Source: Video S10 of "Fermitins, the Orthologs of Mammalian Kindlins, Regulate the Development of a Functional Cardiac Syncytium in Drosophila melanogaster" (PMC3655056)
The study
The authors mutate or silence Fermitin 1 and Fermitin 2, the fly orthologs of the vertebrate adhesion protein Kindlin-2, and test whether the structure and beating of the adult heart change.

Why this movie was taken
It is the w1118 control for comparison with Fermitin-deficient hearts. The abdomen of an adult female (5-7 days old) was opened from the ventral side in artificial haemolymph, and the beating heart, which lies along the dorsal cuticle, was filmed over body segments A2 and A3. This is not the raw video, and there is no fluorescent marker: each greyscale frame was subtracted from the preceding one, so dark pixels mark movement since the previous frame and white means little or no change. Single panel, 300 frames, a 10 s sequence (about 30 frames per s). No clock or scale bar; the orientation of the heart is not stated for this movie.

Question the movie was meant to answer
Where and when does movement occur in the control heart, and how does its timing compare between different regions, such as upper left and lower right?

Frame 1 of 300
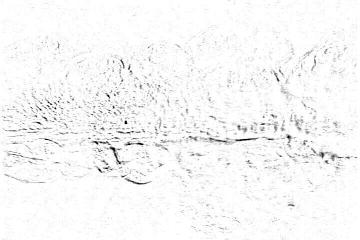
The adult fly heart is a tube one cell layer thick, built of paired cardiomyocytes whose myofibrils run mainly around the lumen. Ostia admit haemolymph and internal valves separate the chambers [PMC5044875], while longitudinal muscle fibres spread over the ventral side of the tube [PMC10744189], alary muscles tether it to the body wall and pericardial cells flank it. From other work, the beat is myogenic: pacemaker activity spreads between electrically coupled cardiomyocytes, and its direction can reverse. Kindlin-family proteins help activate integrins, anchoring muscle to matrix and neighbouring cells, so losing Fermitins might disturb tube structure or the coordination of contraction. This control shows how an intact w1118 heart coordinates its movement across A2 and A3.

The heart is already mid-movement: a long, nearly continuous edge along its axis, probably one wall of the tube, is displaced together with shorter segments at both ends of the filmed stretch. Curved outlines outside that wall, probably pericardial cells, are moving too, and a short oblique element among them is the margin of a small rounded cell lying against the tube. The fine flecks on the inner side of the long edge lie over the left part of the tube itself. They are probably the longitudinal fibres on its ventral face, which face the camera, carried along by the moving wall. Because subtraction registers contraction and relaxation alike, this single frame cannot give the beat's phase or direction, or show whether the two ends move in synchrony.

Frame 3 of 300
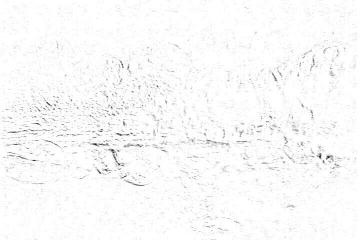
Over about 67 ms the heart wall slows down because this stretch of tube is probably finishing its re-expansion. In the unsubtracted recording of the same heart, the lower wall is still creeping outward, away from the lumen, by less at each frame, while the opposite wall has almost stopped. The fall is uneven: the long wall edge breaks into short pieces and fades most along the half of the tube toward the lower-right end, while the fine longitudinal lines at the opposite end and the margin of the small rounded cell keep moving. A compact cluster at the lower-right tip also stays active, so this is not a simple end-to-end shutdown.

The fading edge drifts slightly toward the rounded cells outside it, and the most strongly curved outline shifts the same way, as expected if cells tethered to the wall are carried out with it. The whole stretch also drifts slowly along its axis toward the left end, so elastic recoil through matrix and tethering muscles probably drives much of this late movement. The regional difference could reflect staggered timing or local mechanics; a complete beat is needed to decide.

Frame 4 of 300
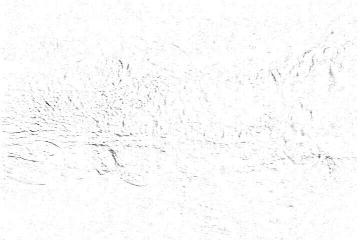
The middle of the tube has now nearly stopped while the left end is still moving, so this slow end of re-expansion does not finish everywhere at once. Over about 33 ms, the last strong piece of mid-tube wall edge almost disappears. Toward the left end, the longitudinal lines persist, as do the margin of the small rounded cell and the fine flecks of the longitudinal fibres over the tube. The cluster at the lower-right tip weakens but has not stopped, and the small structures at the upper right stay active. Movement therefore remains on both sides of a quiet middle, which argues against a single stopping front sweeping from one end to the other.

The rounded cell's margin barely changes position as the curved outline beside it weakens, so the cell is probably creeping with the tissue it is tethered to. Local tethering could delay these regions, so late movement need not mean late electrical activation.

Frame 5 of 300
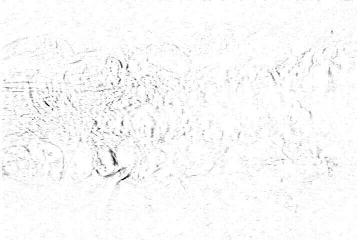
The left part of the heart is now moving differently rather than just finishing its re-expansion, while the tube toward the lower-right end stays comparatively quiet. Over about 33 ms, the long lower wall lines on the left largely vanish as the lower wall stops moving outward. Crosswise and curved edges appear instead, including a rounded outline, probably a pericardial cell, and fresh short lines along the opposite wall. Subtraction shows edges best when they move across their own length, so this tissue has switched from sideways motion to motion along the heart's axis. In the unsubtracted recording the axial drift is toward the left end, and on the left it roughly doubles at this step. Cardiomyocyte shortening beyond the left end of the filmed stretch, longitudinal muscle or elastic recoil could each pull it this way.

The margin of the small rounded cell strengthens in place, and a curved edge at its base joins it, consistent with a tethered cell being pulled along with the tube. This could be the start of a new phase of the beat, beginning on the left. The lower-right cluster weakens slightly, so the two ends now differ clearly.

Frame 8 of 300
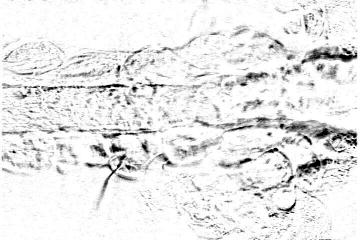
The heart now contracts in sequence, with the left part leading and the right end, including the lower-right region, peaking only about 33 ms later. From its quiet start, movement first strengthens along the left and middle walls. It then builds along both right-hand walls while the left walls fade to thin lines. The farthest stretch of the upper right wall comes last, roughly 40 ms behind the left. Opposite walls shift toward each other, so the lumen is narrowing: this is systole, driven by circumferential myofibrils. The left-end stirring just beforehand was therefore probably its onset.

The lag fits excitation passing between coupled cardiomyocytes, though mechanical pulling may contribute, since some right-side structures stir early. Rounded cells alongside, probably pericardial, move with the wall, as expected if matrix and fibres tether them.

A long strand running outward from beside the rounded cells at the left tube now moves as well; it is probably an alary muscle fibre or a trachea.

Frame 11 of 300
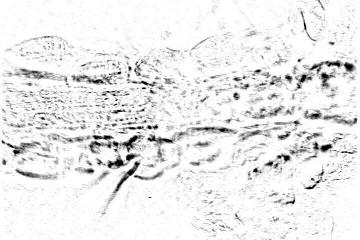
The left part of the heart now re-expands while the right end stays narrowed for longer, so relaxation is staggered too. Over about 100 ms, the strong right-hand wall movement fades and leaves those walls closer together. The left walls then strengthen again and move apart, probably marking early diastole as cardiomyocytes release tension and elastic matrix and tethering muscles reopen the lumen. The lower right wall starts to draw outward about 33 ms after the left walls, but the upper right wall is still held in. The right end's own relaxation has therefore begun on one side only.

In between, tissue all along the filmed stretch shifts along the axis toward the right end: crosswise edges appear mid-tube, and the outward strand and nearby rounded cells travel that way. The still-contracted right side could be pulling on the softening left, although longitudinal muscle could contribute. Fine lengthwise rows now moving across the left tube are probably those longitudinal fibres, carried by the re-expansion.

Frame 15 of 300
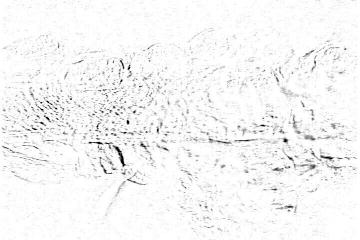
The right part of the heart now completes its own relaxation, so its late wall movement at the last note was indeed the start of early diastole. Its opposite walls move quickly apart over about 67 ms, then slow sharply over the next 67 ms. The left walls had already faded about 33 ms into this interval, so relaxation keeps the left-before-right order of systole. That fits sequential repolarisation and calcium removal in coupled cardiomyocytes, while the slowing suggests elastic tissue and tethering muscles are nearing their resting length.

As the right lumen widens, slender curved edges become visible reaching inward from both walls at about the same level. They are probably the lips of an internal valve or ostium, still shifting after the walls have nearly stopped, perhaps under haemolymph flow or slow tissue drift.

On the left, lengthwise rows give way to short oblique or crosswise marks, so the muscle there has probably switched from widening to slow axial movement, perhaps passive recoil.

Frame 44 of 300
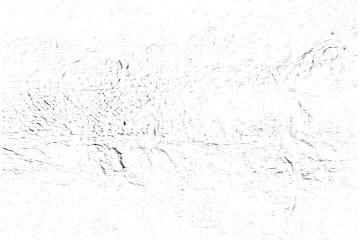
The heart is entering its brief diastolic rest, having completed two more full beats since the last note, in the same order as before. Systole again narrows the left chamber first, while the right walls barely move. The right walls then follow within about 33 ms, and the farthest upper right wall slightly later still. Re-expansion also runs left before right but with a longer lag: the lower right wall follows the upper left by about 50 ms and the upper right wall by 80-90 ms. From quiet to quiet takes about 0.47 s, roughly two beats per second. The repeated order in both phases suggests stable pacing and conduction between coupled cardiomyocytes, though a tug between neighbouring regions isn't excluded.

The slender lips inside the right tube shift while the left begins to contract and the right walls are still weak. They move toward the left end, by about as much as the walls and muscle around them. They are therefore being carried by the axial pull, and this shift gives no sign of haemolymph pushing on them from the left. Now both walls and lips have almost stopped. Faint movement persists mostly in the left muscle and its attached tissue, probably slow elastic recoil.

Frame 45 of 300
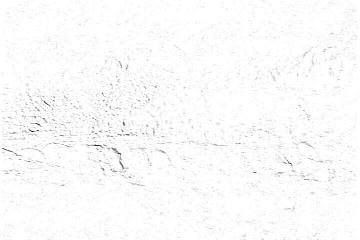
The heart stays in diastolic rest, and over about 33 ms its residual movement dies down further, first on the right. The slender lips inside the right tube and the tissue at the upper right fade, while the right walls stay almost still, so blood flow or recoil there is probably nearly spent.

The left muscle and its attachments are still creeping. Their fine oblique marks thin out, but a few short lengthwise edges sharpen, including a small paired outline, perhaps a cell or muscle fold. The curved edge of the neighbouring rounded structure keeps moving but hardly changes position. This fits slow elastic recoil through matrix and tethering fibres, with a slight turn from axial toward sideways motion. Such a turn could also be the first stirring of the next left-sided systole, but the walls show no clear inward stroke yet, so rest is the safer reading.

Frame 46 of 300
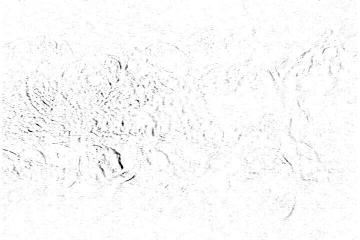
Diastolic rest is probably ending on the left: the muscle there, which was creeping to a halt, now moves again, mainly along the heart's axis and toward the left end, about twice as fast as one frame earlier. Over about 33 ms the short lengthwise edges and the paired outline break up, while crosswise and oblique marks spread through the left and mid-left tissue. The edge of the neighbouring rounded structure, perhaps a pericardial cell, strengthens almost in place, and a new curved edge joins its outer end. The sideways turn I noted last time therefore did not continue.

The long walls show no clear inward stroke, so circumferential shortening is not yet evident here. A similar axial shift, also leftward, came just before the first systole, so cardiomyocytes beyond the left end of the filmed stretch may already be contracting and pulling on this tissue; longitudinal muscle is an alternative. The right walls stay nearly still, with only faint crosswise edges and some upper-right tissue stirring, consistent with a weaker tug passing through tethered tissue.

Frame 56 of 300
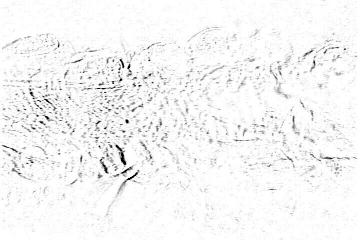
The heart completes one more beat and settles back toward diastolic rest in about 0.33 s. The left walls surge within 67 ms of the axial stirring I noted, supporting that stirring as the prelude to systole. The lower wall of the right tube is already moving then, but both right walls are strongest about 33 ms later, as the left fades to thin lines. The left re-expands while the right tissue shifts mainly along the axis, toward the right end. The right walls then separate about 67 ms after the left. The lag is short in contraction and longer in relaxation, probably because coupled cardiomyocytes activate almost together but release tension at different times; mechanical pulling could also contribute.

The outward strand moves during both left wall strokes and also between them, when the tissue shifts lengthwise. It probably follows axial pull as well as wall diameter, as an alary fibre or trachea attached to this tissue would. Now the right walls are nearly still. The valve-like lips drift slightly toward the left end at the same rate as the surrounding wall, so they are mostly being carried, but a blurred segment at the inner end of the upper lip also appears. The left muscle creeps obliquely, probably by elastic recoil.

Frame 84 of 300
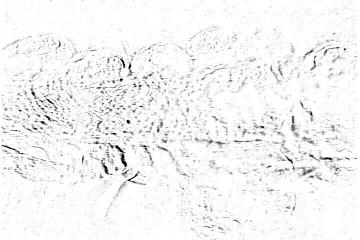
The heart completes two more beats over 0.93 s and returns to almost the same early rest state, so its period holds steady at about 0.47 s. Wall positions, the outward strand and the lower valve-like lip closely match the earlier rest, arguing against progressive dilation or slipping attachments over this short span.

In the latest beat, movement falls to a minimum, then the upper-left wall and its tissue stir while the right walls stay quiet. A curved structure outside the lower-right tube moves just as early, probably tugged through attachments. About 67 ms later both ends are contracting strongly. The left walls then move in relaxation while the right tissue shifts axially, and the right walls separate some 67-100 ms behind. The short contraction lag and longer relaxation lag thus recur, consistent with stable pacing and well-coupled cardiomyocytes whose calcium removal or loading differs by region.

Slightly more lower-right movement and a weaker upper lip now probably reflect a small phase difference.

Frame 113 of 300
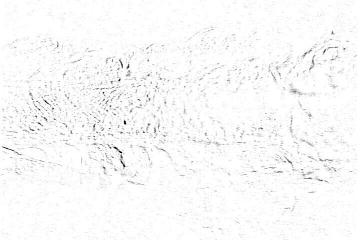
The heart completes two more beats and settles slightly deeper into diastolic rest than at the last note. The most recent cycle again takes about 0.47 s, with no obvious drift in pacing. In this beat the left walls and the lower wall of the mid and right tube move in first, and the remaining right walls join about 33 ms later. Re-expansion stays more staggered, with the upper right wall moving apart 67-100 ms after the left, so the lag difference persists.

The valve-like lips give the new evidence. With the right walls almost still, a blurred segment appears at the inner end of the upper lip, close to the lower lip's edges. A similar one appeared at nearly the same phase one beat earlier. Unlike the lips' edges, which drift with the surrounding tissue, this segment moves by itself. It is probably a flexible flap swinging as haemolymph fills or equalises pressure between chambers. It could belong to an internal valve or to an ostium. In other work, fly valve cells round up and press together to seal the lumen in diastole [PMC11925464]; no clear seal is visible here, so a valve is not favoured. The left muscle's slow oblique recoil is also dying down.

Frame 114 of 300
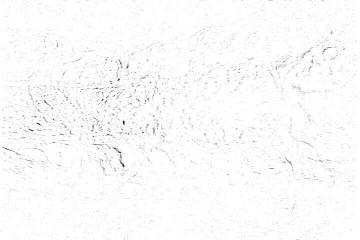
The heart sinks further into diastolic rest, and over about 33 ms the right side quiets most. The blurred segment at the inner end of the upper valve-like lip shrinks to a faint trace, and the lower lip fades without a clear change of position. The leaflet movement I described was therefore brief, as expected if haemolymph pressure on its two sides is evening out, although passive recoil of the lip would look similar.

Along the lower-right tube the lengthwise wall edges largely disappear while a short oblique edge persists. The wall there has almost stopped widening, and what remains is probably slight axial creep in attached tissue.

The left muscle still creeps, with scattered oblique marks, and the curved edge of the neighbouring rounded structure moves almost in place. Neither wall shows an inward stroke, so the cardiomyocytes here are probably still relaxed. This left-sided residue again looks like slow elastic recoil through matrix and tethering fibres, but it could also include pull from beyond the filmed stretch.

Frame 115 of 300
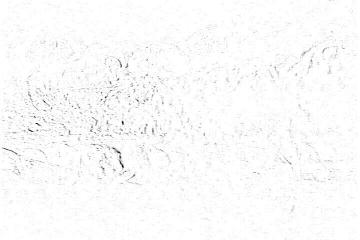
Diastolic rest is now nearly complete on the right, while the left tissue no longer quietens with it. Over about 33 ms the valve-like lips fade to faint traces and the short oblique edge at the lower-right wall weakens, so filling and recoil there are probably almost spent. Only the tissue at the upper right keeps stirring slightly.

On the left, the muscle's slow axial drift toward the left end stops slowing but has not yet clearly sped up. The curved edge of the neighbouring rounded structure strengthens almost in place, and a short edge joins its outer end, while a small rounded outline on the opposite side of the tube, perhaps a pericardial cell, becomes clearer. The curved edge has been visible through every rest, so it mainly marks continuing creep. About five beat periods have passed since an earlier axial stirring that preceded systole, so the first tug of the next beat is due. The change is small and neither wall moves inward, so continued elastic creep is the safer reading.

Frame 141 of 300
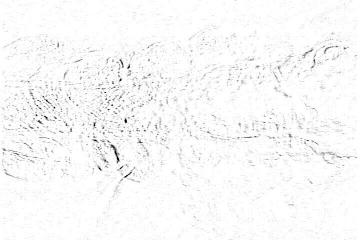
The heart finishes two more beats and is just entering diastolic rest, a slightly earlier phase than before, with the right walls still slowing. The complete beat again lasts about 0.47 s, so pacing holds. The left walls and the lower right wall narrow nearly together, and the farthest upper right wall comes last, up to about 50 ms behind. The right walls then keep separating as the left ones fade, the lower right wall ahead of the upper. This repeated asymmetry probably reflects fast activation through coupled cardiomyocytes, with local differences in force release and tethering.

The outward strand and the rounded cells beside the left tube again swing toward the left end as systole begins and back toward the right end as the left wall re-expands. They are therefore pulled lengthwise as well as inward in every beat.

The upper valve-like lip now shows only a thin trace, consistent with a flexible flap just beginning its brief early-rest swing, or already slowing.

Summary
The adult fly heart is a tube of coupled cardiomyocytes whose circumferential myofibrils narrow the lumen in systole. As they release tension, elastic matrix and tethering muscles probably reopen it. Over the whole 10 s the w1118 heart began 21 beats. They came 0.43-0.51 s apart (mean 0.47 s, about 2.1 per second), with no lasting drift.

The first beat shows the cycle. The movie opens at the slow end of a relaxation. At about 0.13 s (frame 5) the tissue was tugged along the axis toward the left end. From about 0.17 s the left walls and some lower-right tissue moved in, and the right walls peaked near 0.23 s (frame 8). The left was re-expanding by about 0.33 s, the right soon after, and both slowed by 0.47 s. The muscle shifted toward the right end between the left wall's two strokes, then crept back toward the left through rest, probably by elastic recoil.

Wall positions at rest and at full contraction vary slightly from beat to beat without a trend, which argues against dilation or slipping attachments over 10 s. Integrin adhesion, which Fermitins should support, may help maintain this, but a control alone cannot show that.

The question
The movie answers much of it. Movement occurs along both walls in A2 and A3, and in attached rounded cells, strands and longitudinal muscle. Upper-left and lower-right contract almost together: the lower right trails by about 15-20 ms, less than one frame, and only the far upper right trails by about 40 ms. In relaxation the order is the same but the lag is longer: the lower right follows the upper left by about 45-60 ms and the upper right by about 80 ms. This average order held over the 20 beats that could be measured in full, with no reversal. Both regions then share a short rest (frames 45, 84 and 115).

The shortest lags are interpolated between frames 33 ms apart, so they are coarse. Conduction cannot be separated from mechanical pulling, and unknown orientation prevents calling the order anterograde or retrograde.

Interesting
1. The regions relax with a longer lag than they contract with. Fast spread of excitation followed by regional differences in calcium removal, filling or elastic load could explain this. I am confident of the pattern and unsure of the cause. High-speed GCaMP imaging alongside raw diameter traces from both regions would test it.

2. In the right tube the lower wall relaxes about 20-35 ms before the upper wall, although the two contract nearly together except at the far end. On the left the order in relaxation is the opposite, with the upper wall first, so one sideways pull on the whole tube is not enough. Opposite walls may be loaded or tethered differently. My confidence is moderate. Calcium imaging of both walls, then cutting individual alary fibres, would separate these.

3. Slender lips inside the right tube mostly drift with the surrounding tissue, but a blurred segment at the tip of the upper lip moves on its own for about 70-100 ms in early rest, in each of the first ten beats (best near frames 57-58 and 112-114). It may be a flexible valve or ostial flap moved as pressure evens out, though recoil is possible. Known fly valve cells round up and seal the lumen in diastole [PMC11925464], which is not clearly seen here. My confidence that it is haemolymph-driven is low. Labelled valve and ostial cells with tracer beads in the haemolymph would test it.

